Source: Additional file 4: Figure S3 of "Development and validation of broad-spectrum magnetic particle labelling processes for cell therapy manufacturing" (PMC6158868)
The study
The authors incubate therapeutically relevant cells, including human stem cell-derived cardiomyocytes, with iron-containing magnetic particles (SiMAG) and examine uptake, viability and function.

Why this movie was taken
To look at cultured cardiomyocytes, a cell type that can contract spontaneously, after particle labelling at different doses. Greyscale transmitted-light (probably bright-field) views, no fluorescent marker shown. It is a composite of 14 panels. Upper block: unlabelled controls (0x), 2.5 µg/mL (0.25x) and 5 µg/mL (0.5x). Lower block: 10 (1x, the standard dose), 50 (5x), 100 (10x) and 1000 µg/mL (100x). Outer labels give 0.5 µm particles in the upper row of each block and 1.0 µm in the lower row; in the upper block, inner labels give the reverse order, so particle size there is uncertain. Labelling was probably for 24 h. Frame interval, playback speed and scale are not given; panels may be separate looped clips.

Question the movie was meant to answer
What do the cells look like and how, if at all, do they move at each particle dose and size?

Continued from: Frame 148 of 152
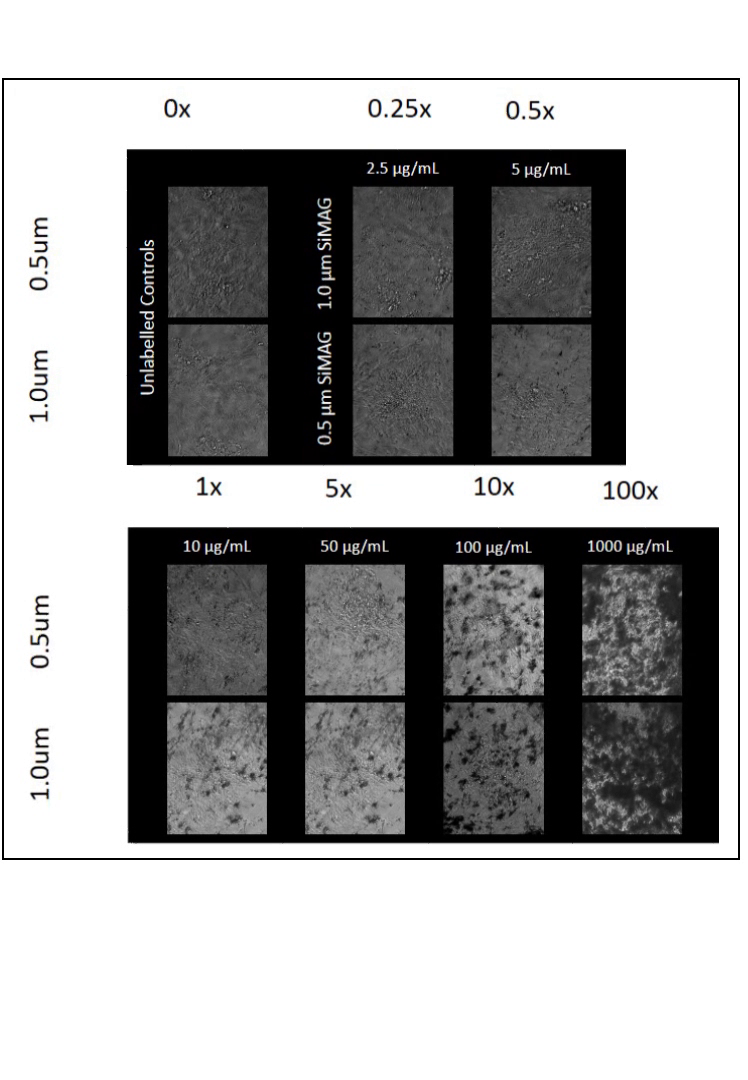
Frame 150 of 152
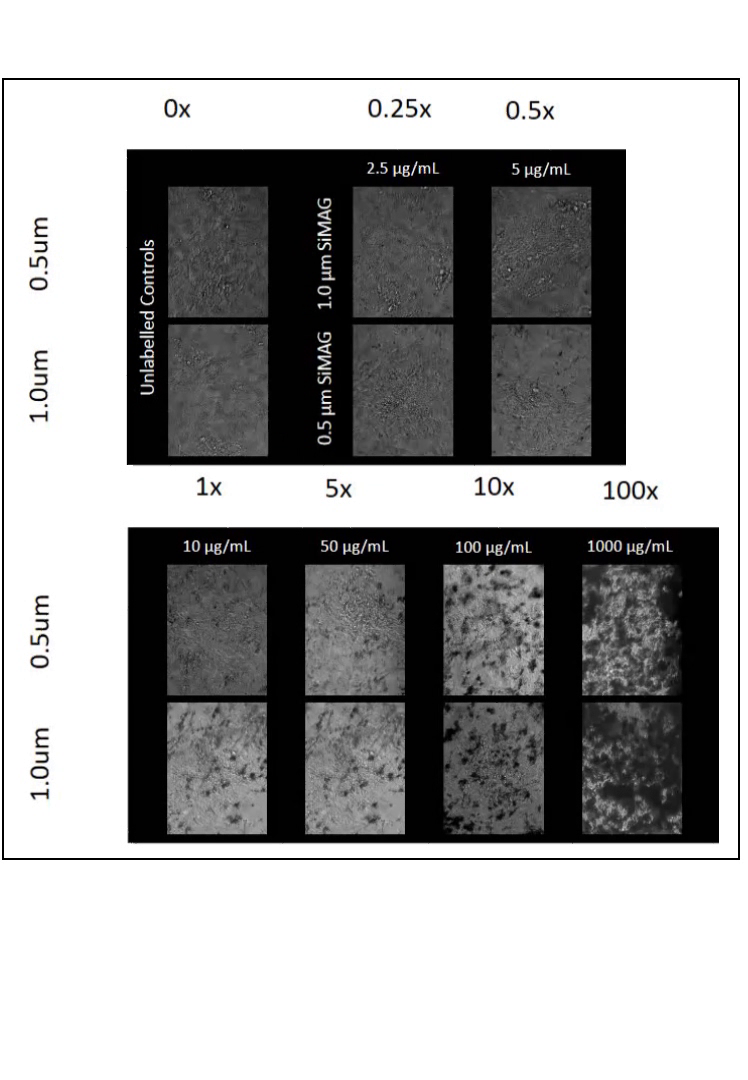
The cardiomyocyte sheets are relaxed at nearly every dose, and the movie itself returns to its opening view. The 5 µg/mL sheet with slanting ridges sits slightly displaced, as at the first frame, and edge shading is back at 50 and 1000 µg/mL (0.5 µm).

Fine texture smooths out in most sheets at once, including the controls and around the foci at 2.5 and 5 µg/mL, while positions hardly change. This is the opening image being shown again and is no sign of cell flattening or particle uptake.

The layers end where they began: attached, with foci and clumps in their resting positions. The recorded beats therefore caused no visible lasting deformation, though a replayed view cannot show what the cells did afterwards.

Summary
Human stem cell-derived cardiomyocytes form attached sheets here, and they beat in every panel. In other cultures, such cells pace themselves: depolarisation admits calcium, the sarcoplasmic reticulum releases more, sarcomeres shorten, and gap junctions spread excitation. Calcium reuptake then relaxes them.

Real time is unknown, so I use frame numbers. Each sheet shortens and recoils once in frames 4–23, 36–55, 66–85, 96–115 and 126–146. The most mobile fifth of each field moves by about 0.7 to 1.9% of the panel width, with half-maximal shortening lasting roughly 5 to 10 frames. Foci and ridges draw in neighbouring texture in several sheets, and particle clumps are dragged and released. Between beats all sheets return to rest.

Dishes keep the same order and nearly the same excursions about every 30 frames, in step with a lighting change in two panels. Separate cultures cannot share a pacemaker, so each panel is probably one short clip, with one beat, looped.

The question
The movie answers this largely. It shows appearance: nearly continuous sheets in the controls and at 2.5 and 5 µg/mL, dark clumps in the 1.0 µm panels labelled 10 and 50 µg/mL and at 100 µg/mL, and cells largely hidden at 1000 µg/mL (frames 1 and 60). It also shows movement: reversible contraction in both controls and at every labelled dose (for example frames 36–55). No dose up to 1000 µg/mL abolishes beating in the field shown.

It cannot rank doses. At peak, about 55% and 25% of the field moves visibly in the two controls, 50 to 65% at 2.5 and 5 µg/mL, 67 to 87% at 10 to 100 µg/mL, and 64% (0.5 µm) or 22% (1.0 µm) at 1000 µg/mL. There is one field per condition, and particles both mark and hide the cells. Rate and rhythm cannot be read from looped clips. The 1.0 µm panels at 10 and 50 µg/mL show the same field about four frames apart, so they are probably one clip and not two doses. Particle size is ambiguous at low dose.

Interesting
First, dense ridged foci at 2.5, 5, 50 and 100 µg/mL pull surrounding cells inward. They may be thicker, better aligned cardiomyocyte patches that generate more force, or simply softer spots with weaker anchorage. The convergence is clear in several sheets, but the cause is a guess. Troponin T staining with traction force microscopy and calcium imaging would separate these.

Second, particle clumps move with the contracting layer at 100 µg/mL, and at 1000 µg/mL (0.5 µm), and return to place. They are coupled to it mechanically, whether bound to the surface, trapped in matrix or engulfed. In mesenchymal stem cells, similar particles end up in vesicles (PMC5573958). Gentle washing, then electron microscopy or confocal imaging with lysosome markers, would locate them here.

Third, the 1.0 µm sheet at 1000 µg/mL moves least, over about a fifth of the field. The load may weaken or stiffen the layer, fewer cells may contract, or the particles may hide motion; one control moves over a similar share of its field, so I have low confidence in a dose effect. Long, unlooped recordings from several fields, with calcium imaging and force measurement, would give rate, rhythm and strength at each dose.

